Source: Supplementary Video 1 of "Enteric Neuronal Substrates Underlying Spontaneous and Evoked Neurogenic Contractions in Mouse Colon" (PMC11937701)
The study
The authors image calcium in unparalysed whole mouse colon ex vivo, while tracking tissue movement, to find which enteric neurons are active during spontaneous and evoked contractions.

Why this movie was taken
It is part of the basic description of spontaneous contractile activity, before neuron-specific sensors are used. The mouse is CAGGS-GCaMP3: most cell types, including muscle and neurons, express the calcium sensor GCaMP3 (greyscale, brighter when calcium rises). The middle colon is slit open and pinned flat, mucosa-side down, loosely enough to allow some movement, in warmed, oxygenated buffer. No stimulus is described for this movie. Oral (proximal) colon is to the left, anal (distal) to the right. Widefield fluorescence; the methods give 20 frames per second and 2-minute recordings, but this file's playback timing and scale are not stated. Single panel; the blue outline and yellow bar below are not explained (the bar's moving mark may show playback position).

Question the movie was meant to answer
How does the tissue move during spontaneous activity, and when and in which cells does calcium change relative to that movement?

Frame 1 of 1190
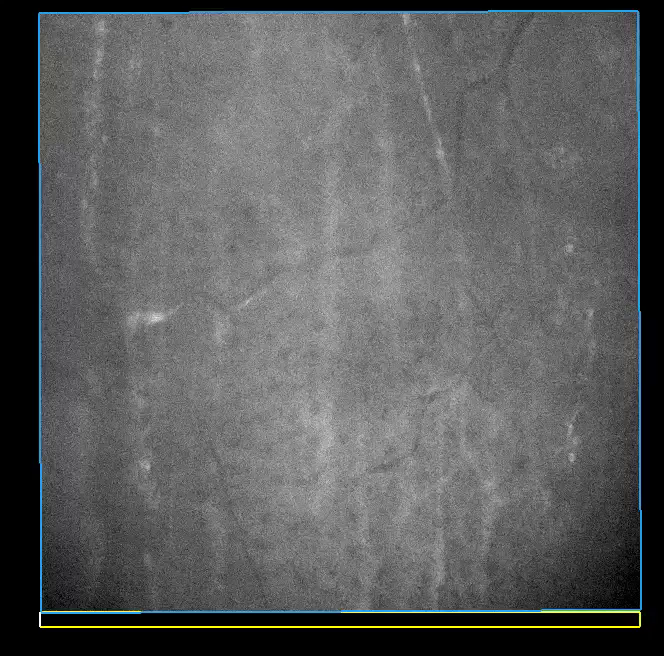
The mouse colon wall moves its contents through two muscle layers, with the myenteric plexus between them. Longitudinal muscle runs oral to anal and circular muscle runs around the gut. Enteric neurons in the plexus excite or inhibit both layers, and in other work interstitial cells of Cajal supply pacemaker activity. In muscle, calcium entry and release drive actomyosin shortening; in neurons, calcium rises with firing. With GCaMP3 in most cell types, both could brighten, so location, shape and timing must separate them. The mucosa faces down, so the serosal side and outer muscle are probably toward the lens. With no stimulus, the recording asks what the wall generates by itself, and whether calcium rises before, with or after movement.

At this moment the wall shows no obvious contraction: GCaMP3 fluorescence is low and diffuse, without a bright band of muscle. Faint strips running around the gut probably mark myenteric ganglia, which lie in circumferential rows in mouse colon, though circular muscle bundles or folds could contribute. The short bright segment lying oral to anal, toward the oral end, may be a nerve strand or a vessel-associated cell. Dark branching lines are probably blood vessels. One frame cannot show whether bright structures are active or simply rich in sensor, so this is a provisional baseline.

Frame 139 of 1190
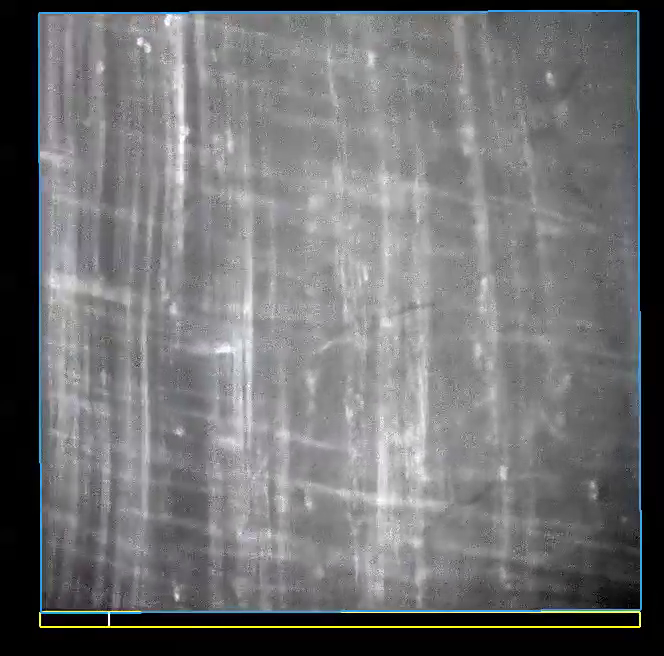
The resting wall first fires brief circular muscle volleys, then recruits longitudinal muscle, and only afterwards circular muscle strongly. Circumferential bundles brighten around frames 47–57 and again around 93–101, fading between, while thin, slightly oblique oral–anal strands flash briefly around frames 41–49, 75 and 93. The wall moves only slightly, so this early calcium is too weak, brief or local to do much mechanical work.

From about frame 115, with circular bundles quiet, longitudinal bundles brighten across the wall, flickering every few frames, as the sheet moves anally by nearly a fifth of the field's length. That timing fits longitudinal shortening, although vessel spacing changes little here, so much of the pull probably comes from muscle outside the field.

Between frames 121 and 139 circular bundles join in, anal ones first, then mid-wall, then oral. The sheet stops near frame 129 and is already returning orally when this frame is reached. Serial recruitment toward the oral end would suit descending motor neurons ending their inhibition in sequence or ascending excitation, but coupled muscle could also spread it. Bright spots along broader rows may be ganglion cells; their firing cannot be separated from muscle here.

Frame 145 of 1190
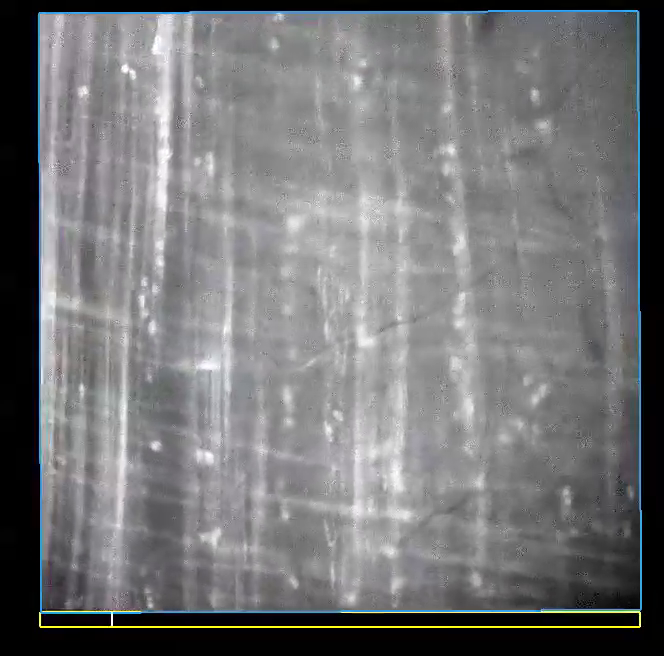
The wall now shortens around the gut while moving back orally, so the circular muscle activity is probably doing mechanical work. Circumferential spacing falls by nearly 3%, equally in the oral, middle and anal thirds, while oral–anal spacing barely changes. The oral shift is therefore mostly whole-sheet displacement, from recoil or from pull outside the field. Oral circumferential strands stay bright and mid-wall ones brighten slightly, as expected if raised calcium sustains actomyosin force. Longitudinal bundles dim briefly and brighten again within this interval, so they are flickering and have not switched off; pulsed motor input could do this.

Discrete rounded cells also stand out, singly or in clusters along the circumferential rows. Several were only faint blurs at matching tissue positions, so they are probably myenteric cell bodies, neurons or glia. They could be firing as the circular muscle contracts, but because outlines sharpen as well, the moving wall may simply have brought the plexus into focus. They become conspicuous after circular muscle is already bright, which does not establish that muscle led.

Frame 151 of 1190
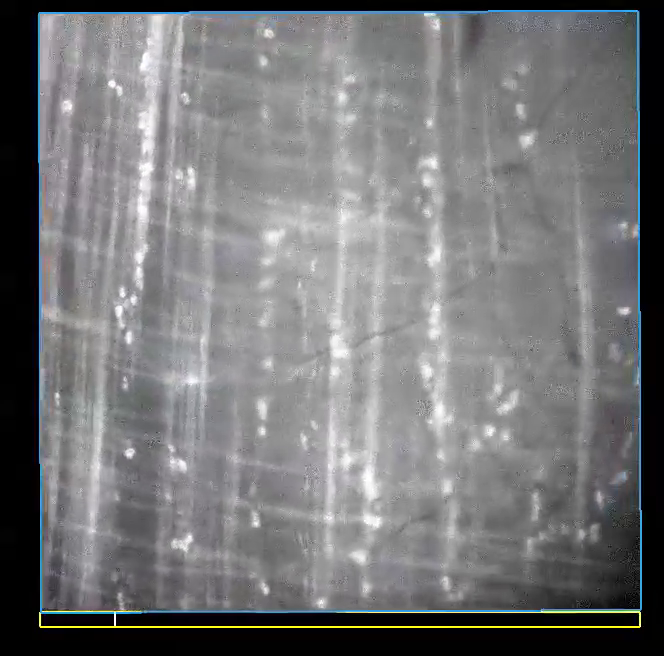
The circular muscle keeps shortening the wall with its calcium still raised. Circumferential spacing falls by another 2–2.5%, evenly from the oral to the anal third, and oral–anal spacing may close by up to about 1%. Followed with the tissue, oral strands hold nearly the same GCaMP3 brightness and mid-wall strands stay bright or strengthen slightly. Oral bundles look weaker mainly because the moving sheet carries them toward the dimmer edge of the field and out of it. Sustained calcium is thus still available to drive the force.

The sheet continues orally, one end of the circumferential rows travelling about one and a half times as far as the other, so it shears and turns; uneven pull from neighbouring muscle or the pins could do this.

The rounded cells grow crisper and more conspicuous, and more appear anally, some carried in by the moving sheet. This strengthens their identification as ganglion cells separate from muscle. Continued firing is possible, but most brighten together without distinct flashes, so better focus could explain much of it.

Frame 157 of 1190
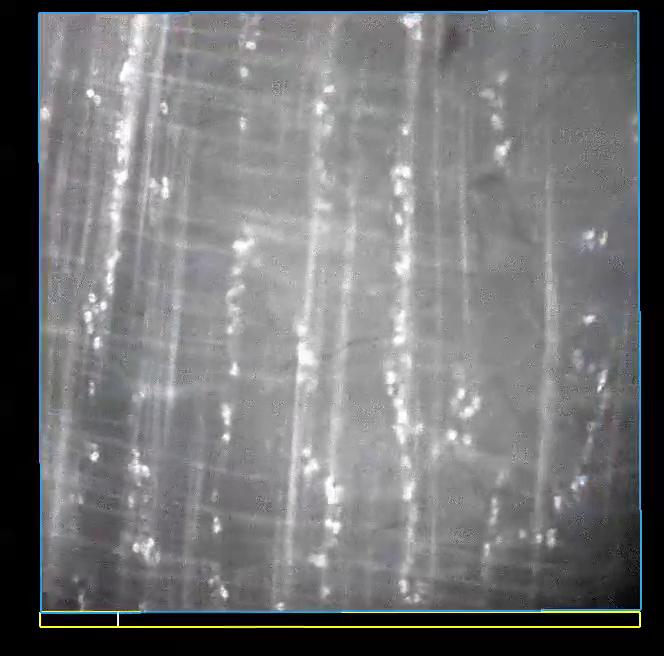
The circular muscle continues to shorten the wall, more slowly, while its calcium stays near a plateau. Circumferential spacing falls by about 1.5% in every part of the field. In the moving tissue, oral and mid-wall strands change by only a few percent, and strands toward the anal side hold or sharpen; apparent oral fading comes largely from tissue travelling toward the poorly lit edge. Slower shortening without a clear calcium fall could mean that the muscle is meeting more resistance from the pins and stretched neighbouring tissue.

The sheet still moves orally and turns, one end of the rows again travelling about one and a half times as far as the other. Anal ganglion cells travel slightly farther orally than oral ones, closing oral–anal spacing by roughly 1%, so longitudinal muscle is probably shortening a little too.

The ganglion cells stand out more clearly along the rows, and an anal row is carried further into view. A dark vessel mid-field blurs away as they sharpen, which strengthens focal change as a cause. Sustained neuronal firing remains possible but unproven.

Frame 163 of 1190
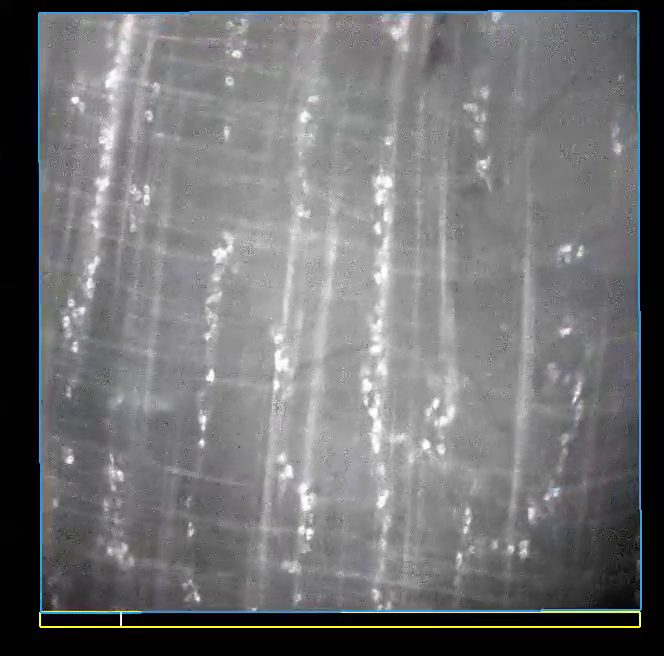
The circular muscle is reaching the end of its first phase of shortening, and it does so evenly. Circumferential spacing falls by only 0.5–0.8% in the oral, middle and anal thirds, so no part of the wall has stopped contracting ahead of another. Muscle calcium dips by a few percent near frame 161 and then steadies, consistent with a brief lapse in drive. Oral–anal spacing closes by about another 0.5–1%. The sheet continues orally and also turns by about a degree within its plane, so part of what looked like shear is rotation, and most of the travel is still whole-sheet displacement.

A few thin longitudinal strands sharpen briefly and fade, which may be another small pulse of muscle calcium.

The ganglion cells are now at or near their clearest, with most of them peaking within a short span. Some show bright rims around darker centres, as expected if GCaMP3 fills the cytoplasm but is largely excluded from the nucleus. This supports cell bodies in focus, without showing new firing; their peak falls when muscle calcium is not at its highest, so muscle glare alone does not create it.

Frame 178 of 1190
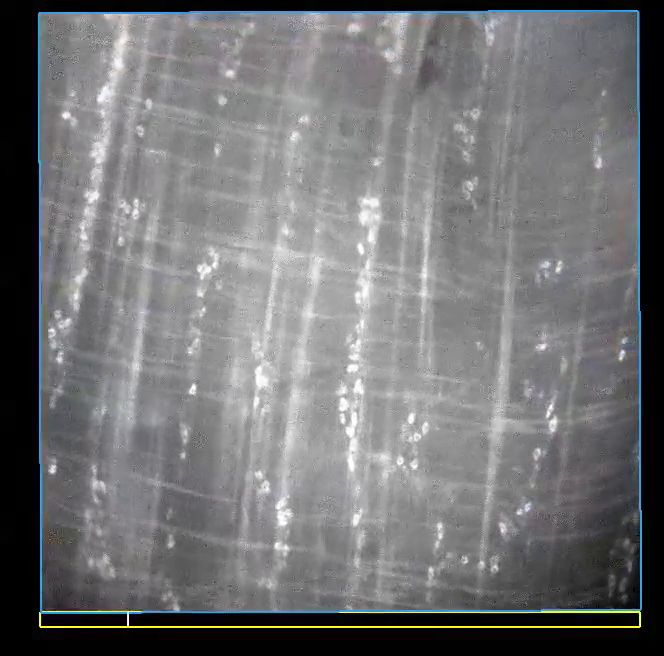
Both muscle layers now recruit again, and longitudinal shortening becomes as strong as circular shortening. From about frame 165, fine oral–anal strands multiply and brighten, and circumferential bundles strengthen with them across the oral and middle wall, with anal bundles following. Their brightness rises in small steps about six frames apart. Oral–anal spacing closes by about 2%, more than in earlier intervals, and circumferential spacing by about 1–1.4% in every third of the field. The sheet moves orally and turns more slowly, then nearly stops, so the muscle may be pulling against its attachments at a turning point.

Repeated small pulses shared by both layers suggest a common rhythmic drive. In mouse colon, motor complexes involve coordinated myenteric firing near 2 Hz (PMC7418536), so pulsed motor input is plausible; coupled muscle action potentials could also do this. The unstated time base prevents a direct match.

Several ganglion cells look softer or dimmer as the muscle sharpens, so focus probably exaggerates the calcium rise, though it would not readily explain shortening along both axes. No ganglion cell gives a distinct flash beforehand, so the drive remains unidentified.

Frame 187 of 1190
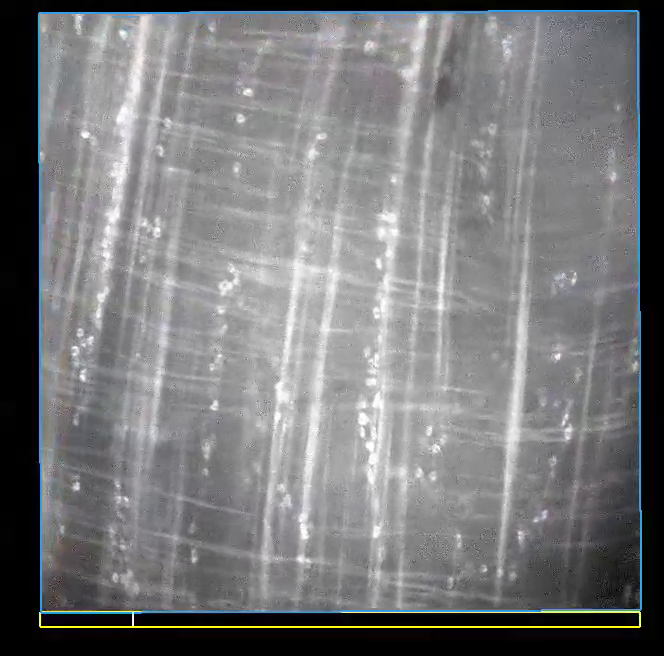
Circular muscle recruits further, and the wall reverses direction, moving anally while still shortening. Circumferential bundles mid-wall and toward the anal side brighten progressively, while oral ones hold or soften slightly. The rise begins while the sheet creeps, before its fastest movement, so calcium could be adding force to the shift. Fine longitudinal strands remain visible and strong.

Oral ganglion cells travel farther anally than anal ones, closing oral–anal spacing by roughly 1%, which supports continued longitudinal shortening. Circumferential spacing falls by about 1% orally and mid-wall and by about 1.5% anally, so circular force is shared across the field. Whole-sheet travel exceeds this local shortening, so activity outside the field or elastic recoil probably helps.

Many ganglion cells soften or dim as muscle sharpens, again suggesting a focal shift toward muscle. That could exaggerate muscle brightening and hide neuronal activity, so neither a neural nor a myogenic trigger can be assigned.

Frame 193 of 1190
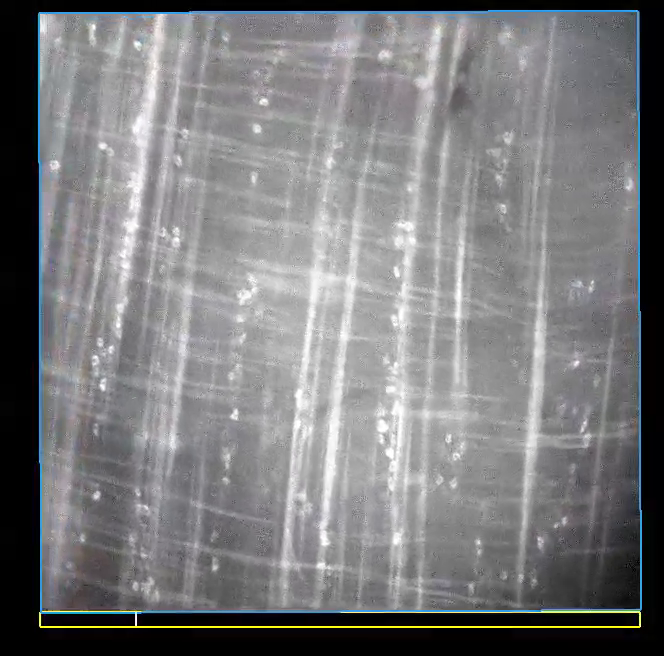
The wall keeps moving anally, now mostly as a whole sheet, while circular muscle calcium stays high. Ganglion cells at the oral and anal sides travel almost equally far, so the longitudinal shortening seen just before has largely paused. Around the gut, spacing closes by only about half a percent, equally in the oral, middle and anal thirds. The sheet also drifts around the gut and turns slightly. Traction from muscle outside the field, or elastic recoil, therefore probably drives most of this travel.

Circumferential bundles mid-wall nevertheless remain intense, and a few beside the central ganglion row stand out more. Raised calcium with little new shortening would fit muscle holding tension against the pins and neighbouring tissue, though force is not measured here. Several ganglion cells near those bundles soften, so focus may again favour muscle. No cell flashes distinctly, and the source of the drive remains open.

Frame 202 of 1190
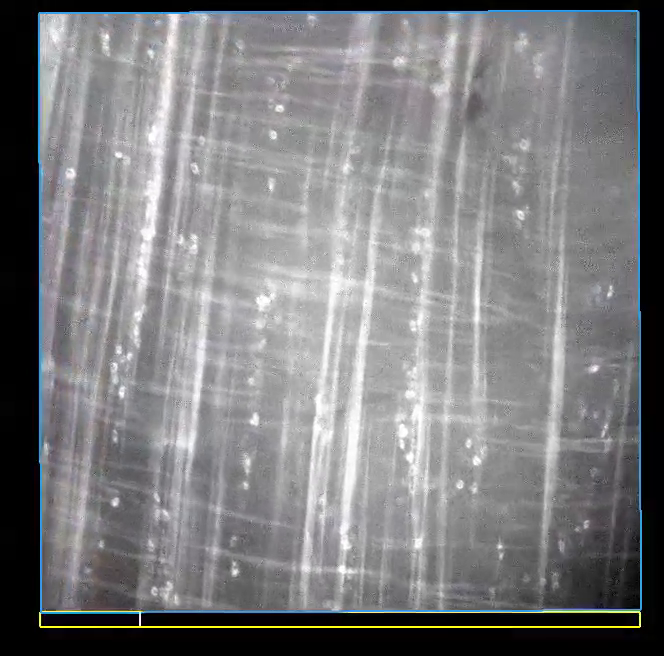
The wall keeps travelling anally, more slowly than before, while muscle calcium climbs toward its highest level so far. Circumferential bundles strengthen in the oral, middle and anal parts of the field, two mid-wall bundles most visibly, with finer strands beside them. Longitudinal strands as a group stay about as bright as before. The contraction is therefore still building its calcium signal late in the movement.

Circumferential spacing closes by about 0.6–0.9% across the field. Along the gut, anal ganglion cells travel slightly farther than oral ones and spacing opens by about 0.4%, so longitudinal shortening has stopped and is starting to reverse although its calcium has not clearly fallen. Stretch by pull from outside the field would explain that better than relaxation. One end of the circumferential rows travels about a quarter farther than the other, so the sheet also turns.

A small anal group of ganglion cells sharpens into bright rims, while some central-row cells soften. The wall may be tilting through focus, or those cells may be gaining calcium; without discrete flashes, their firing remains unproven.

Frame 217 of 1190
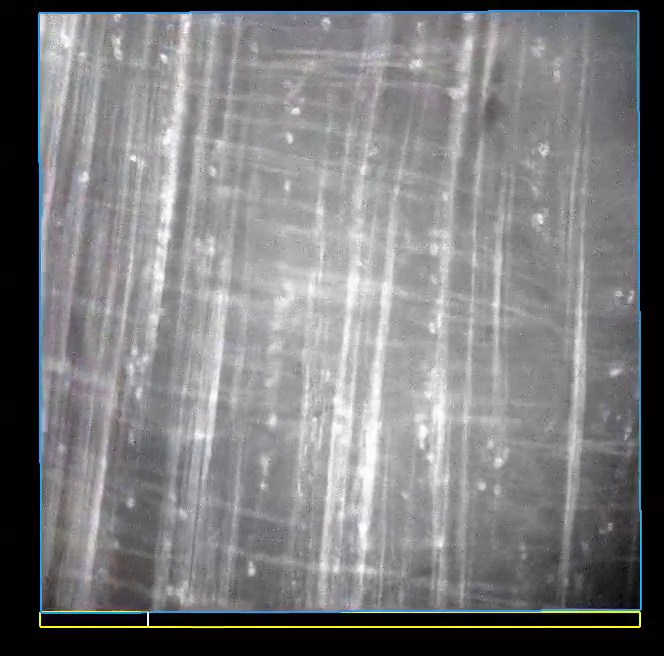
Muscle calcium peaks across the wall and then begins to fall, while the circular layer still shortens slowly. Circumferential bundles are brightest in the oral, middle and anal parts around frames 203–211; by now they have dimmed somewhat, and longitudinal strands have weakened more clearly. Circumferential spacing closes by about 0.5–0.7% everywhere, so circular force is still being held.

Ganglion cells toward the anal side travel farther anally than those at the oral side, opening oral–anal spacing by about 1.2%. The weakening longitudinal strands suggest that this layer is relaxing, although an anal pull could also be stretching it. The anal journey slows to roughly half its starting speed, so the pull may be weakening or meeting more elastic resistance.

Short, fine flecks appear beside the mid-wall bundles, running the same way. These are probably individual muscle cells or fine bundles gaining calcium or entering focus; interstitial cells are possible. Many ganglion cells soften, which fits focus shifting toward circular muscle. No ganglion cell flashes distinctly, so what sustained and now releases the activity remains unresolved.

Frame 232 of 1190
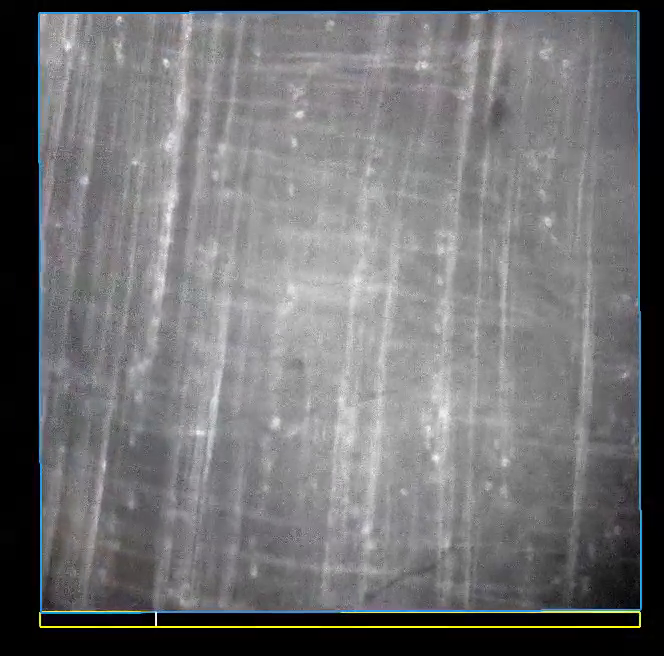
The circular muscle is leaving its active state, while the wall lengthens further along the gut. Circumferential bundles dim in the oral, middle and anal parts of the field, the intense mid-wall ones losing their fine flecks, so calcium is probably falling across much of the layer. Longitudinal strands fade too. The fall is not smooth: brightness dips and partly recovers about every six frames, as if pulses of drive continue at lower strength.

Circumferential spacing still closes by about 0.3–0.5%, so circular shortening outlasts the fading signal. This fits force outlasting calcium, since myosin can stay phosphorylated for a time. Anal cells move anally while the most oral ones barely shift, opening oral–anal spacing by about 1.3%. Longitudinal relaxation would permit this, but a continued anal pull or circular squeezing could drive it.

Several ganglion cells stay bright as neighbouring muscle dims, which argues against uniform signal loss. However, dark vessels emerge mid-wall and other ganglion cells soften, so a focal shift may exaggerate the calcium fall. No cell flashes distinctly, leaving open whether excitatory drive stopped, inhibition began or myogenic activity ended.

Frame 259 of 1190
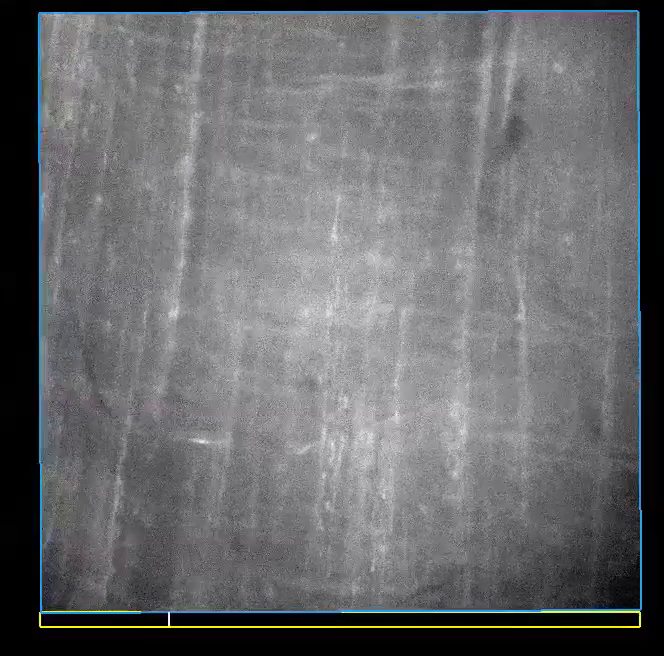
Muscle calcium keeps falling in small pulses while the circular layer stays shortened. Mid-wall bundles brighten slightly around frames 241–247, but only to about the level of a few frames earlier, before oral bundles, longitudinal strands and mid-wall bundles all lose contrast. The pulses that rode on the contraction are therefore continuing on a declining signal. Many ganglion cells fade as well, so defocus adds to the loss.

As this fading proceeds, the sheet drifts anally and around the gut. Oral–anal spacing opens by roughly 1%, while circumferential spacing closes by another 1–2%, so circular relengthening is not yet evident and force again appears to outlast calcium.

Fine, wavy flecks appear along a mid-wall circumferential bundle, then weaken. They may be muscle cells firing asynchronously or buckling as tension drops; interstitial cells are also possible. The short oral segment sharpens into a tapered, spindle-like cell and lags neighbouring bundles, suggesting it occupies another layer that slides against the circular muscle.

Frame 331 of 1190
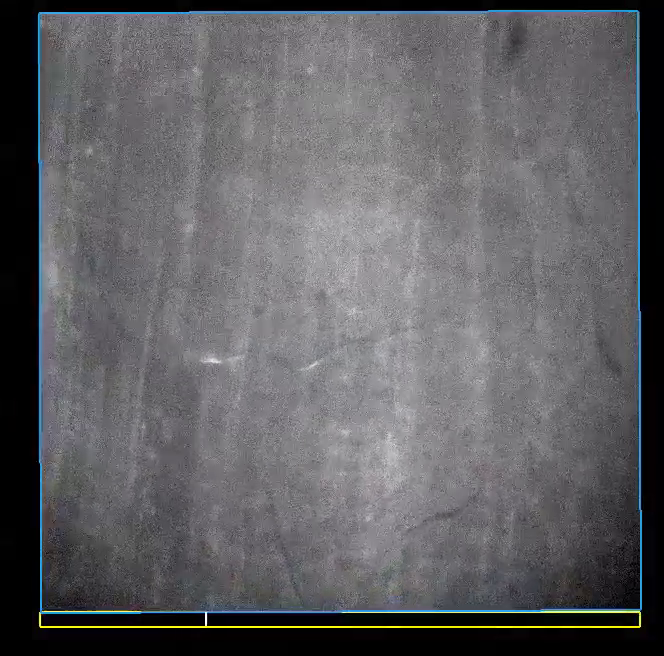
The muscle recruits weakly and locally as its overall signal continues to decline. Circumferential bundles brighten around frames 267–273, along with fine longitudinal strands, while the sheet barely moves. Bundles at the oral margin then flare repeatedly until about frame 297 as several mid-wall strands soften, so the activity is uneven, without a clear travelling wave. These flares do not restore the brightness of the main contraction.

As these bundles fade, the sheet moves around the gut with increasing speed, undoing much of its earlier drift. Vessel and cell landmarks seem to spread perhaps 1–3% in that direction, the first hint of circular relengthening. Falling tension could release elastic recoil, although contraction outside the field could also pull the wall.

Dark vessels emerge as muscle and ganglion cells blur, so focus probably exaggerates the calcium fall. The oral spindle-like segment stays bright throughout, so its signal does not follow muscle activity. A short bright piece also lies along a vessel, supporting a vessel-associated cell there. No ganglion cell flashes distinctly.

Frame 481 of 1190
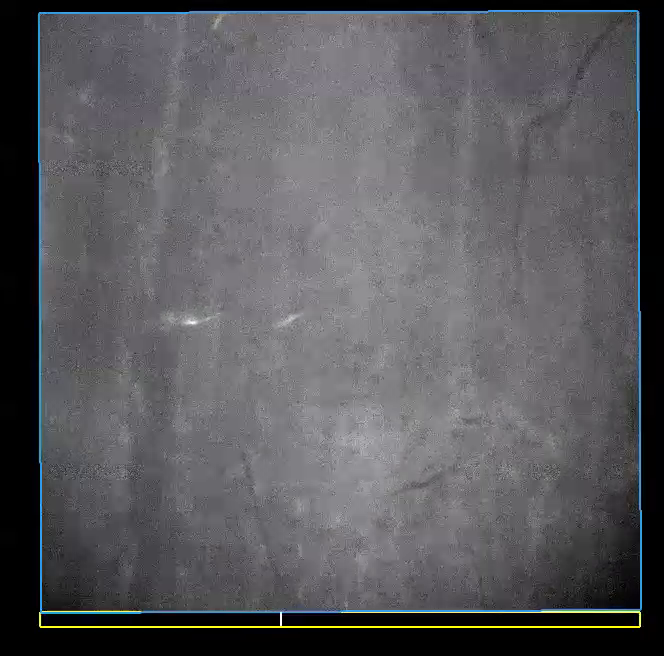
The wall settles into a resting rhythm, with circular muscle firing brief volleys separated by near-silence. The sheet first continues around the gut, then nearly stops by about frame 390; vessel landmarks spread a few percent further in that direction, which supports circular relengthening. Later travel is a slight oral drift.

From about frame 380, bundles beside the oral spindle-like cell, in mid-wall and at the oral margin brighten together, fade, and return at intervals of roughly 40–45 frames, with flares near frames 385, 427 and 469. Regular recurrence across separate bundles favours shared pacing. In mouse colon, submucosal interstitial cells of Cajal fire about 15 times a minute and pace adjacent muscle (PMC7806270); rhythmic motor input remains an alternative, and the unstated playback rate prevents a direct match in time.

Near an anal vessel branch, a short circumferential strand brightens with the same kind of rhythm. The vessel stays visible during the dim periods, so defocus alone is unlikely; the strand may be circular muscle or vessel-wall cells. The oral spindle-like cell stays bright throughout. Ganglion cells are too indistinct to judge firing.

